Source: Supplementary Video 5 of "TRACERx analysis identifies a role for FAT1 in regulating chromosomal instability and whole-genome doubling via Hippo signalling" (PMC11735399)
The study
The authors take genes found mutated in non-small-cell lung tumours, including FAT1, deplete them in cultured human cells, and test what this does to DNA repair, chromosome segregation and genome content.

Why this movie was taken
It belongs to high-resolution live imaging of single cells from G2 through division. The cells are human hTERT-immortalised RPE-1 cells carrying H2B-mTurquoise (labels chromatin) and the FUCCI cell-cycle reporter, treated with FAT1 siRNA; Supplementary Video 4 is the control siRNA counterpart. One greyscale panel is shown, apparently H2B-mTurquoise only. The methods give z-stacks (25 μm range, 0.5 μm steps) every 5 min over 12 h, by confocal or deconvolved widefield microscopy; which was used here, and whether frames are projections or single planes, is not stated. The file has 100 frames and no printed clock. No added drug is stated for this movie. Scale bar 10 µm.

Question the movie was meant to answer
How do FAT1-depleted cells separate their chromosomes in mitosis, and what shape are the nuclei before and after division?

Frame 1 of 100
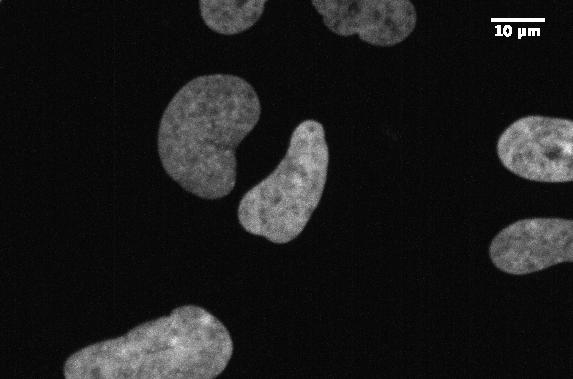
These are human RPE-1 epithelial cells, seen only through their chromatin: H2B-mTurquoise sits in nucleosomes, so it outlines each nucleus in interphase and the chromosomes in mitosis, while cytoplasm, membrane and spindle stay invisible. Normally a G2 cell with replicated DNA condenses its chromosomes, dissolves its nuclear envelope, aligns sister chromatids on a spindle, and separates them once all kinetochores are attached; envelopes then re-form around two equal, usually smooth oval nuclei. FAT1, the depleted protein, is a giant atypical cadherin at the cell surface, linked in other work to Hippo–YAP signalling and the actin cytoskeleton. The experiment asks whether losing it disturbs segregation or nuclear shape.

Every nucleus in view is in interphase: the chromatin is decondensed and finely mottled, with darker patches that are probably nucleoli, and no chromosomes are condensed. Several nuclei already depart from an oval. One is deeply indented like a kidney, its neighbour is bent and tapered with a notch at its broad end, and others are lobed or shouldered. Such shapes could come from an earlier faulty division, a weakened lamina or uneven cytoskeletal forces; one frame cannot separate these. I see no obvious micronuclei. H2B brightness differs between cells, but reporter expression varies, so it cannot establish DNA content or G2 here.

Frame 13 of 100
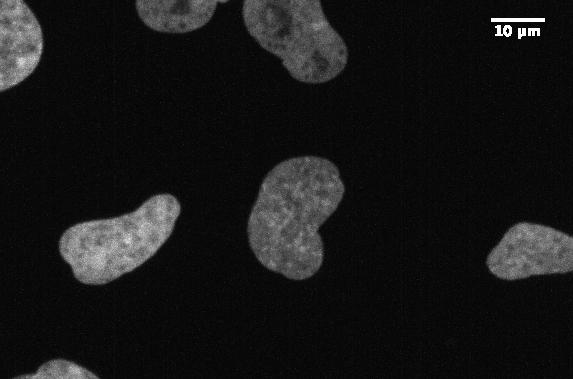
These cells stay in interphase and migrate past one another, with no nuclear envelope breakdown or division in about an hour (at the stated 5 min interval). The tapered nucleus slides past its kidney-shaped neighbour, overlaps its lower lobe for several frames and then separates. The cells therefore probably crossed at different heights, as the image looks like a projection. Each nucleus keeps its own outline and brightness, so they did not fuse or exchange chromatin.

The kidney nucleus keeps its deep cleft before, during and after contact, so its neighbour is not simply pressing it in. A stable cytoskeletal or lamina constraint, or a shape inherited from an earlier division, remains possible. By contrast, a nucleus at the field edge forms a sharp notch that smooths out within tens of minutes, which fits transient forces during migration. The kidney nucleus's chromatin now looks slightly more granular; this could be early condensation or a focus change, and no discrete chromosomes are visible.

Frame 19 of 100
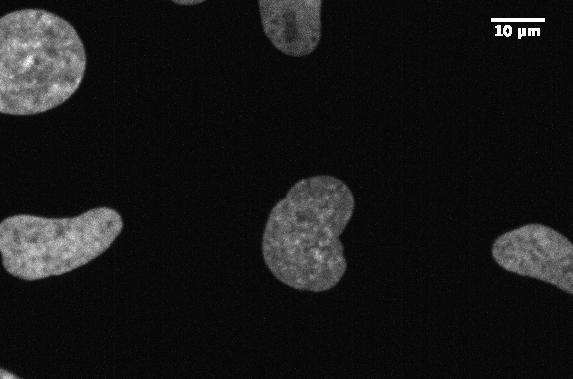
The cells remain in interphase over this half hour, but the kidney-shaped nucleus may be moving toward prophase. Its bright chromatin spots, only hinted at before, persist and become more distinct in the later frames, mostly in its lower lobe. Early condensation in late G2 would do this, though a focus shift could contribute. Its outline is still continuous and no chromosome threads are resolved, so entry into mitosis is not established.

This nucleus keeps its deep cleft while its far side indents, partly smooths and indents again, leaving a waist between two unequal lobes. The persistent cleft beside a fluctuating notch suggests a lasting fold or constraint plus changing cytoskeletal forces; lamina and actin are unseen, so this is a guess.

A large nucleus migrating into view is smooth and nearly round despite coarsely clumped chromatin, so irregular shape is not universal here. The tapered nucleus travels roughly 10 µm away and keeps its bend.

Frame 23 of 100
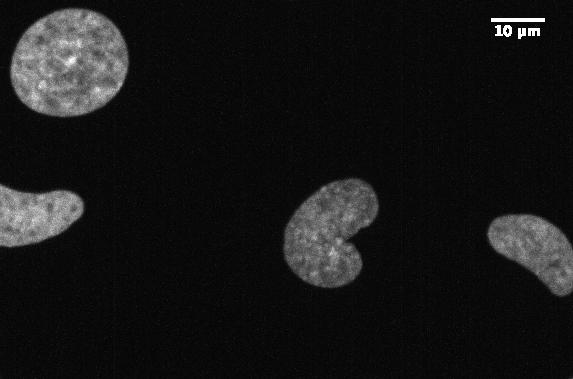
The kidney-shaped nucleus stays in interphase while its fold tightens. Over about 20 minutes its cleft narrows and deepens and the lower lobe curls toward the upper one. The indentation on the far side has smoothed out, and a small notch in the lower lobe appears and is gone five minutes later. A lasting inward pull or obstacle at the cleft, with weaker forces shifting around the rest of the envelope, would explain this. In other work such indentations often house the centrosome and its microtubules, so that is one candidate here, but a guess.

The nucleus's bright spots persist beside the cleft without coarsening into threads, which weakens the earlier suggestion of approaching prophase; folding may also stack chromatin there.

The large round nucleus, now fully in view, is about 20–22 µm across. It could be in G2, polyploid or simply flattened. It and the tapered nucleus move 7–8 µm in opposite directions, keeping their shapes, so migration alone need not deform a nucleus.

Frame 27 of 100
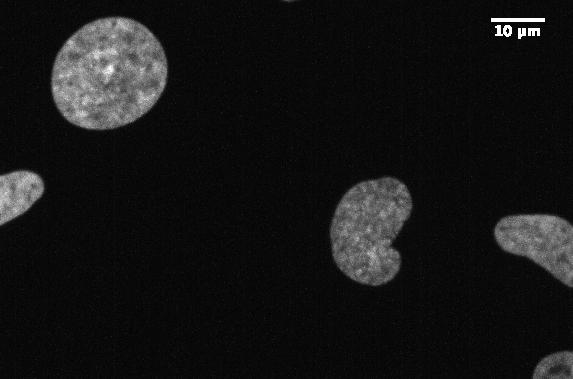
The cells are still in interphase and migrating, and the kidney-shaped nucleus partly relaxes its fold. Over about 20 minutes it travels 7–8 µm and turns more upright. Its cleft stays narrow at first, then becomes shallower as the inner edge of the upper lobe straightens, so the tightening I described earlier was reversible. The cleft never disappears, which still favours a lasting constraint under varying force. It also faces the direction of travel. Migrating cells often carry the centrosome ahead of the nucleus, so this fits a centrosome in the cleft, but that remains a guess without a marker.

Bright chromatin spots persist in the lower lobe without forming threads, but the nucleus has been shrinking: its outline has lost about a fifth of its area since frame 13 (roughly 305 to 243 µm²), while the large round nucleus has kept its size since coming fully into view. Chromatin compaction or a retracting, taller cell before mitosis could do this, so prophase is not excluded. The large round nucleus moves a similar distance with its smooth outline and central bright clump largely preserved. The tapered nucleus moves the opposite way, ruling out simple stage drift. A dimmer nucleus with a dark, probably nucleolar, hollow enters at the field edge.

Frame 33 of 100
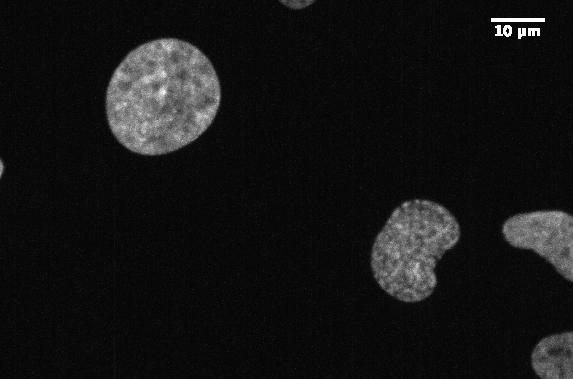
The kidney-shaped nucleus now looks as if it is condensing its chromatin, which would put this cell in late G2 or early prophase. The fine mottling sharpens over about half an hour into many small bright grains separated by darker gaps. The grains now fill both lobes and dot the rim of the upper one, where earlier they clustered beside the cleft. Folding cannot easily explain a nucleus-wide change, and the large round nucleus keeps its coarse pattern, which argues against a general focus or contrast shift. This revives the prophase idea that I had marked down. The outline is still sharp and no separate threads are resolved, so envelope breakdown has not happened.

The upper lobe broadens and rounds while the cleft opens, then partly hooks inward again. If this cell does divide, it will enter mitosis with an already deformed nucleus, so the deformity precedes this division. The cell migrates about 9 µm, so it has not yet stopped moving.

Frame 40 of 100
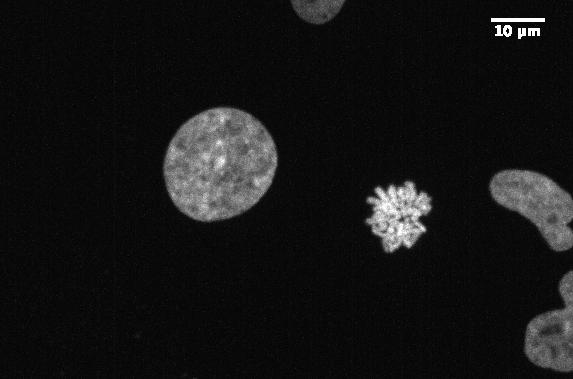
The kidney-shaped nucleus has entered mitosis, confirming the prophase reading, and its cell is now in prometaphase. Its grains thicken into separate short chromosomes that still trace the cleft nucleus. Within about five more minutes they draw together into a ragged horseshoe, so the envelope probably broke down around then, though it is unlabelled. Five to ten minutes later the gap closes into a compact rosette about 12 µm across, with chromosome arms pointing outward. In other work, such a rosette forms as microtubules gather chromosomes around the early spindle while arms are pushed outward; here we probably look along the spindle axis.

The cleft lasts until the chromosomes are gathered and then vanishes, so the deformity clearly preceded this division and did not stop the chromosomes gathering. Chromosomes closing around the cleft fit a centrosome or spindle there, still a guess. I see no stray chromosomes, but attachment errors would not show yet.

The large round nucleus migrates about 16 µm with unchanged chromatin. At the field edge, two nuclei show small lobes beyond narrow waists, though overlap with neighbours is possible.

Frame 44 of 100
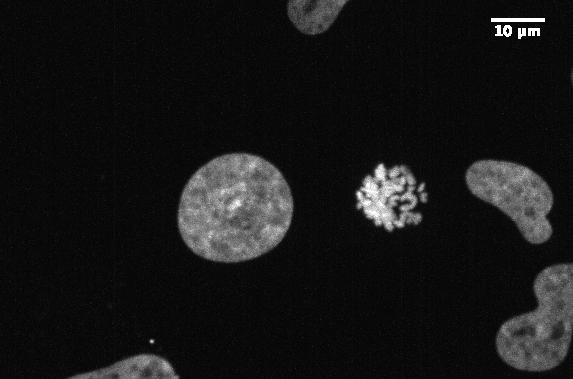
The dividing cell remains in prometaphase and has not visibly formed a metaphase plate. Its rosette persists for about ten minutes, then loosens into shorter, thicker, more separate chromosomes, crowded on one side and scattered on the other. This could mean that kinetochores are losing and remaking microtubule attachments, or that the spindle is tilting, so the rosette's tightness did not lead straight to alignment. Chromosomes also shorten as mitosis continues. At 5 min per frame, prometaphase has lasted about 30 minutes. In the companion control movie, if filmed at the same interval, the dividing cell has a plate 15–20 minutes after its chromosomes gather and starts anaphase at about 30–35 minutes, so a delay is likely here. A plate seen obliquely could hide some order, and the spindle checkpoint is unlabelled.

The two lobed nuclei, now more fully in view, carry their waists as they move and show even chromatin across them, so overlap with neighbours now looks unlikely. Two tiny H2B-bright dots travel beside another entering nucleus, and one is no longer visible at the end; they may be chromatin fragments or micronuclei, though debris remains possible.

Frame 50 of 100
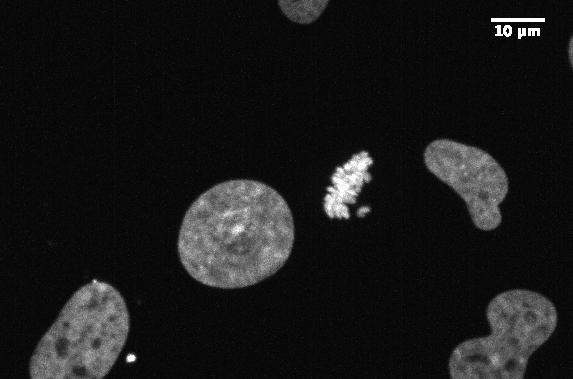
The dividing cell now builds a metaphase plate, but alignment is incomplete. Over about 15 minutes the crowded side of the rosette compacts into an edge-on bar, so the spindle axis now lies closer to the image plane. This favours the tilting option in my last note: the crowded side was probably the emerging plate, not a loss of order.

About half a dozen chromosomes stay behind, all on one side, and join stepwise until a single small body, probably one chromosome, lies a few micrometres off the plate. In other work, such stragglers lie near one spindle pole until motors and corrected kinetochore attachments bring them in (PMC9101661). An unattached kinetochore would keep the checkpoint active, which fits the absence of anaphase about an hour into mitosis and strengthens the case for a delay.

The lobed nuclei keep their waists. The tiny dot now travels against its nucleus's tip, and a larger, very bright body appears nearby; micronuclei or debris remain possible.

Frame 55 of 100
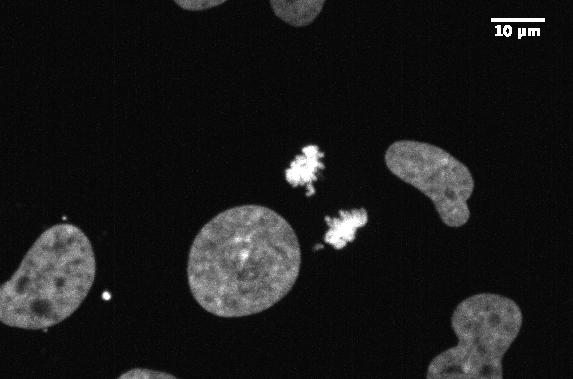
The dividing cell completes alignment and enters anaphase, but its segregation is not clean. The straggler stays just off the plate for another ten minutes, then joins it, and within five more minutes the chromatid sets are parting. That order fits a checkpoint held by this last chromosome and released when it attached, about 75–85 minutes into mitosis. The control cell in the companion movie takes about 30–35 minutes if filmed at the same interval, so this looks like a real delay rather than a permanent block.

Early in anaphase, several chromatin strands span the gap between the sets. Five minutes later the sets are about 13 µm apart with no visible bridge, so most strands were probably trailing arms. One set keeps a tail toward the midzone, and a small, dim body lies about 6 µm to the side of the other, near the plate end where the straggler joined. It could be a missegregated chromatid or a fragment, and might become a micronucleus. Late-aligning chromosomes lag more often in HeLa cells (PMC6359495), which fits the straggler as its source, but that link is still a guess.

The very bright body travels with its neighbouring nucleus, probably carried within the same cell.

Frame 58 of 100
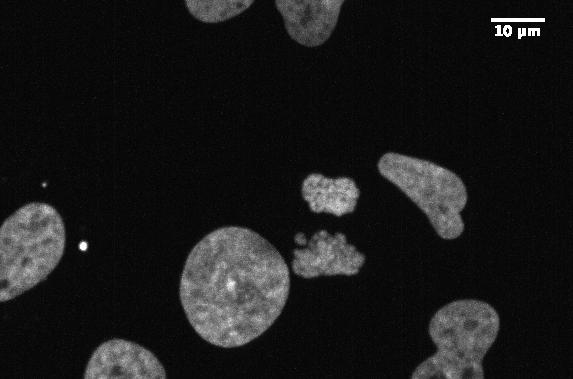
The dividing cell leaves mitosis in these 15 minutes, and one of its daughters keeps a chromatin body outside its main nucleus. Both chromosome sets swell, dim and lose their distinct arms, as expected when chromatin decondenses and envelopes re-form in telophase. The first set absorbs its tail and no bridge reappears, supporting the trailing-arm reading.

The small body first moves a little farther from the second set, then comes to lie beside that daughter's midzone-facing edge. It never visibly joins, and it enlarges from about 1 to 2 µm while its texture comes to resemble the main mass. Decondensing chromatin would do this and debris would not, so it is probably a forming micronucleus; its envelope and chromosome content are unseen.

The new nuclei already differ from smooth ovals: one is waisted, the other flat toward its pole and lobed toward its sister. Unmerged chromosome arms could make those lobes, and they may still smooth out. The daughters sit slightly closer together, about 11 µm apart; cytokinesis cannot be seen with H2B.

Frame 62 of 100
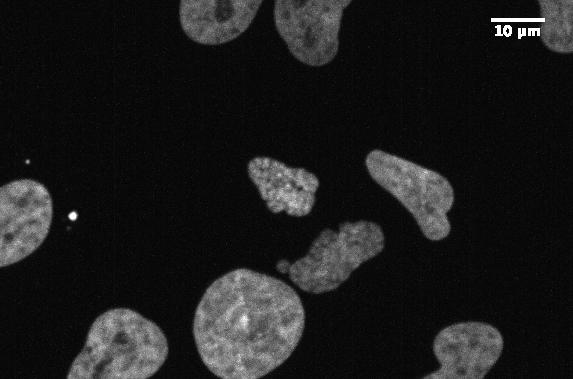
The daughters pass from telophase into early G1 over these 20 minutes, and one still carries chromatin outside its main nucleus. Its small body comes up against the nuclear edge, is hard to tell from a lobe for about ten minutes, then reappears as a separate sphere of about 2 µm at the nucleus's tip. It was therefore probably overlapping rather than fused, which strengthens the micronucleus reading; a new nuclear bleb is less likely but possible.

That daughter's nucleus grows from about 14 to 21 µm long and dims as its chromatin spreads out, while its sister stays smaller, brighter and grainier. The sister may be decondensing more slowly, or its cell may be less flattened. The total H2B signal of the two nuclei is nearly equal, so their different size and brightness give no sign of a gross inequality in DNA, although a projection cannot measure DNA content.

The finger-like lobes partly merge as the envelope expands, so some were transient, but one nucleus keeps a notch and the other becomes tapered and indented. The daughters move to about 17 µm apart, consistent with respreading and migration.

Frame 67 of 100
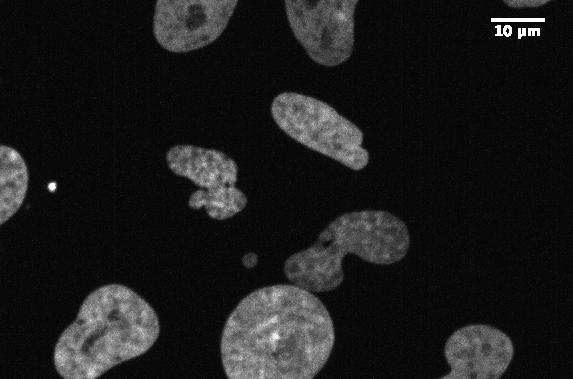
The daughters are in early G1, and the body outside one nucleus now behaves as a true micronucleus. Over about 25 minutes it pulls about 4 µm clear as a smooth sphere, reaching roughly 3 µm, with no visible chromatin tether. This makes a bleb unlikely. Its cell is less certain, since membranes are unlabelled, but it lies nearer the dimmer nucleus (about 4 µm, against 7 µm from the sister) and is similarly dim, so that daughter remains the likelier owner. Its H2B signal is roughly 2% of that nucleus's, about what one of 46 chromosomes would give, although projection makes this rough.

Both main nuclei become more misshapen as they expand. The dimmer one stretches to about 24 µm and bends around a deepening waist, while small dark holes open beside it, perhaps unfilled gaps between lobes or re-forming nucleoli. Its sister dims slightly and pinches into two lobes, one with a small side bud. My earlier suggestion that the lobes might smooth out holds only for the fingers. The daughters separate to about 29 µm, mostly through the sister's migration, so cytoskeletal forces acting on unevenly assembled or soft envelopes could explain the waists, but this is a guess.

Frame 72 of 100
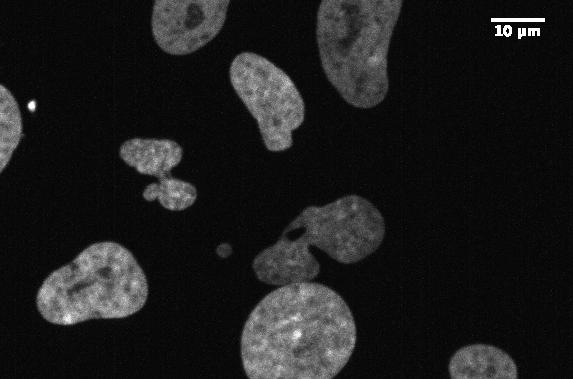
Both early-G1 daughters keep remodelling toward multilobed nuclei, and the brighter one is now held together by a very thin neck. Over 25 minutes its two lobes draw apart until fine chromatin strands, about 2 µm across in total, link them. They have not separated, and the small side bud persists. This nucleus was one compact mass about an hour earlier, so the pinching came during expansion. Pulling on a soft envelope as the cell migrates another 9 µm could do this, perhaps along a seam between chromosome groups, but that is a guess.

In the dimmer daughter, the small dark holes become one opening about 3–4 µm long, as dark as the space outside and bounded by a thin chromatin strip. Nucleoli elsewhere stay greyer, so my nucleolus alternative now looks unlikely. This is probably a true gap, giving a partly ring-shaped nucleus like the toroidal nuclei linked to chromosome missegregation in other work (PMC10822581).

The micronucleus stays about 3 µm wide and moves about 5 µm in step with the dimmer nucleus, strengthening its assignment to that daughter.

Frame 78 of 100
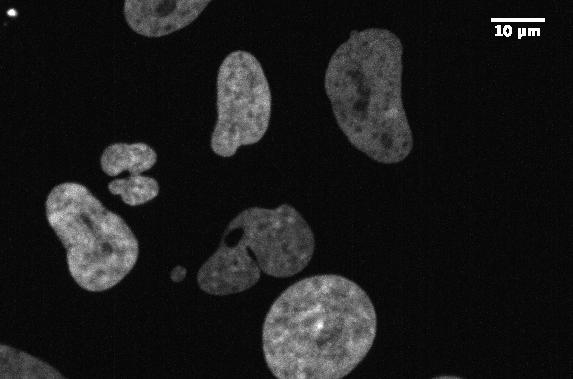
The early-G1 daughters keep their abnormal nuclei, but the strain on the brighter one seems to ease. Its two lobes, which had been pulling apart, fold back side by side over half an hour, and their chromatin neck shortens without breaking. The side bud's base also broadens. Thus the neck was no step toward fragmentation; cytoskeletal forces probably stretch and release the two lobes.

In the dimmer daughter, the wedge between the lobes narrows to a slit while the enclosed opening rounds and widens, from about 3.4 to 6 µm² in area. Its growth while the neighbouring wedge closes supports a true gap with its own rim. A new small bud also rises from the far lobe, perhaps at a weak patch of envelope, though lamina is unseen. The micronucleus again travels with this nucleus, roughly 9–10 µm, firming its assignment.

A neighbouring interphase nucleus rotates and develops a waist, whereas the large round one moves without deforming, so interphase nuclei here differ in how much they deform.

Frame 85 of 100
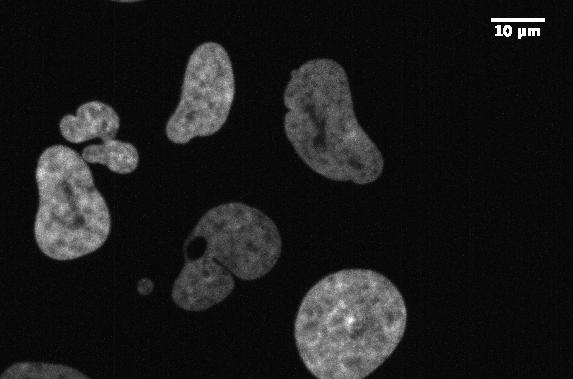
Both G1 daughters stay multilobed about two and a half hours after anaphase, but their nuclei reshape differently. Over about 35 minutes, the brighter nucleus folds further. A shallow dent in its leading lobe deepens until a rounded knob stands out, and the other lobe's side bud lengthens into a finger. A short chromatin neck still joins the lobes as they travel roughly 8–10 µm. The relief I described was therefore local and temporary, probably because cytoskeletal forces shift around a soft or unevenly built envelope.

The dimmer nucleus becomes smoother. Its new bud flattens away, so that was a transient bulge rather than evidence of a lasting weak patch. The cleft thins to a line while the neighbouring gap keeps widening, to about 9 µm², so the lobes press together without visibly fusing there. The nucleus's outline grows only about a tenth meanwhile, so the gap is being stretched open rather than scaled up with it. The micronucleus, still separate, again moves with it.

A neighbouring interphase nucleus also gains a sharp notch and bends as it migrates, showing that indentations can arise here without a recent division.

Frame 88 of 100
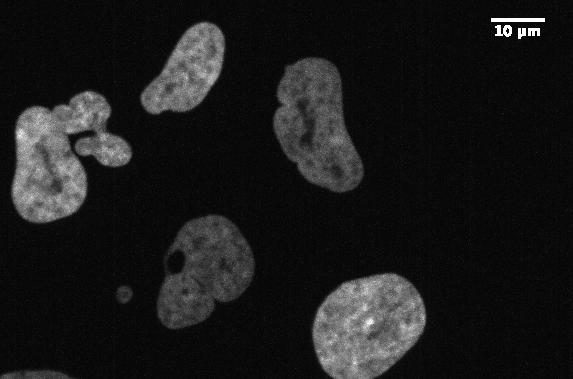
The G1 daughters keep their abnormal architecture over these 15 minutes while their cells migrate. In the dimmer daughter, the slit between the lobes fades to a faint, broken line, with an outer notch still marking it. The lobes are pressing closer or partly overlapping; whether their envelopes have fused cannot be told from H2B. The neighbouring opening persists and no longer widens, and the micronucleus stays separate and moves about 4 µm with this nucleus.

The brighter daughter keeps its chromatin neck, and its finger shortens into a blunt bud, another sign that these protrusions remain pliable. A waisted interphase nucleus migrates about 8 µm and meets the daughter's knob, touching or slightly overlapping it. The knob formed before contact, so this neighbour's nucleus did not push it out.

The large round nucleus develops a shallow dent that eases within about ten minutes into a straight flank. That corrects my view that it moves without deforming, and it has not regained its round contour. It still has no deep lobes or gap like the daughters', whose defects arose as their nuclei rebuilt and expanded after division.

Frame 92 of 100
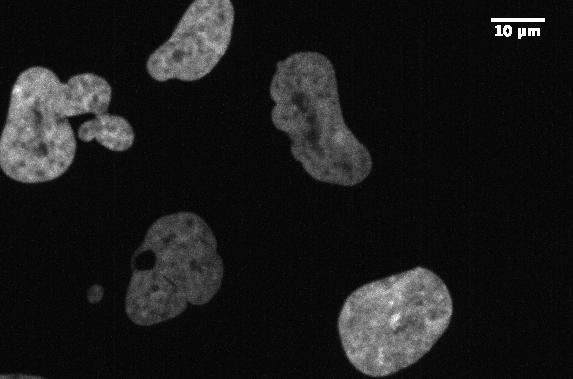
The daughters, now about three hours past anaphase, keep their abnormal nuclei in G1, and no other cell enters mitosis in these 20 minutes. The dimmer daughter migrates about 6 µm with its micronucleus in step. Its round gap and thin chromatin rim persist, and a remnant of the slit is still visible, so the lobes have not clearly merged. A shallow new notch on the opposite side appears only at the end and may be transient.

The brighter daughter keeps both its neck and its blunt bud. The waisted neighbour slides roughly 7–8 µm alongside it, and the knob's outline disappears into that nucleus's edge. Overlap at different heights is likelier than fusion, as in the earlier crossing, but H2B alone cannot exclude fusion until they separate.

A neighbouring interphase nucleus deepens a scalloped row of bulges along one side while its opposite side bends inward. Uneven cytoskeletal compression of a slack envelope could wrinkle it this way, though this is a guess. Nuclear irregularity is therefore not confined to newly divided cells.

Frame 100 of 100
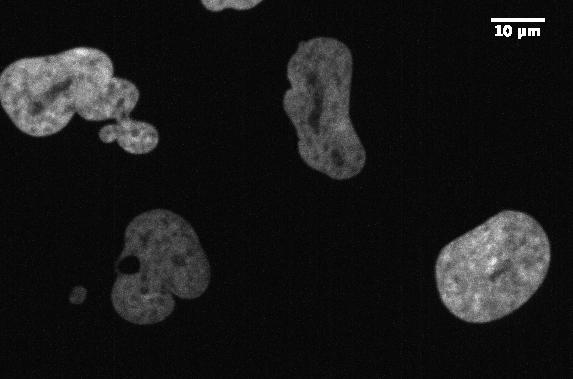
The daughters end the movie still in interphase, about 3¾ hours after anaphase, without regaining compact oval nuclei. In the dimmer daughter, the notch I thought might be transient does fade from the outer flank by the end. The old boundary between the lobes instead partly reopens: its inner slit is lost from view, but its outer notch deepens over about 25 minutes into a cleft several micrometres long. The lobes had therefore probably pressed together there without fusing. The gap persists at an almost constant size, and the micronucleus still moves with this nucleus without rejoining it.

The brighter daughter keeps its neck and bud. As the waisted neighbour turns and slides across, the outlines of both nuclei can be followed where they cross, strengthening overlap over fusion.

The large round nucleus migrates about 20 µm with one flank flattened or faintly hollow throughout, so it too is held in a deformed shape while it moves, but it forms no lobes.

This cell thus went from a deformed nucleus through prolonged alignment to a micronucleus and two misshapen daughter nuclei. Attributing that sequence to FAT1 loss requires controls and many cells.

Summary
In RPE-1 cells, the envelope holds interphase chromatin in one nucleus; mitosis breaks it down, kinetochore attachment aligns the chromosomes, and envelopes re-form around the separated sets. H2B-mTurquoise shows only the chromatin part. At 5 min per frame, migrating interphase cells occupy the first hours, and one kidney-shaped nucleus keeps its cleft while the cleft's depth varies and its outline shrinks by about a third. Its chromatin is clearly grainy by about 2 h 40 min and forms a rosette by about 3 h 15 min. Alignment is slow: a last chromosome joins the plate only about five minutes before anaphase, which begins 75–85 min after the chromosomes first gather, near 4 h 25 min. The chromatid sets part without a lasting bridge, but a small body remains outside one set. Over the next hour it rounds into a probable micronucleus. Both daughters first form fairly compact nuclei, then become lobed as they expand, one with a chromatin-free gap and the other with lobes joined by a thin neck. They reshape repeatedly but remain misshapen at 8 h 15 min.

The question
This FAT1-siRNA-treated cell separates its chromosomes into two sets, but slowly and imperfectly. Alignment is incomplete in frames 44–52, anaphase leaves a small body beside one set in frame 55, and a probable micronucleus persists in frames 62–100. Its nucleus was already cleft before division (frames 1–37), while its daughters are lobed, necked or perforated (frames 62–100). Other interphase nuclei range from smooth and round to waisted. In the control movie, one cell goes from chromosome gathering to anaphase in six or seven frames (30–35 min if also filmed every 5 min), and its daughters later become nearly oval, with no obvious micronucleus. However, its nucleus also notches shortly before mitosis, and waisted nuclei occur there too. The movie therefore answers the descriptive question clearly for one division, but only partly for FAT1-depleted cells generally. One cell per condition cannot show that FAT1 loss is the cause, or how often this happens; that needs many cells and confirmed depletion.

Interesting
1. One daughter nucleus encloses a dark, chromatin-free opening. It starts as a pinhole about an hour after anaphase (frames 66–68), widens to about 9 µm² by frame 86, then stays that size. The envelope may have sealed around a small cytoplasmic or spindle remnant and been stretched open later. I am fairly confident it is not a nucleolus, less so of its origin. Lamin, tubulin and nucleolar labels with z-sections would test this.

2. The daughters expand unequally: in frame 78 the dimmer nucleus covers roughly twice its sister's area. Their total H2B signals were nearly equal in frames 62–67, so unequal flattening, decondensation or nuclear import is a likelier cause than a gross difference in chromosome content. The size difference is clear, its cause is not. Nuclear volume from z-sections and chromosome painting would separate these.

3. The pre-mitotic cleft outlasts large shape changes and disappears only as chromosomes gather around it. The control nucleus notches only about 15–20 min before its chromosomes gather, so a fold may be ordinary at mitotic entry and its long duration the unusual part. The cleft may house the centrosome, and could bias where chromosomes start and so delay the straggler. This is speculative. Centrin, microtubule and kinetochore markers, comparing cleft and oval nuclei, would test it.

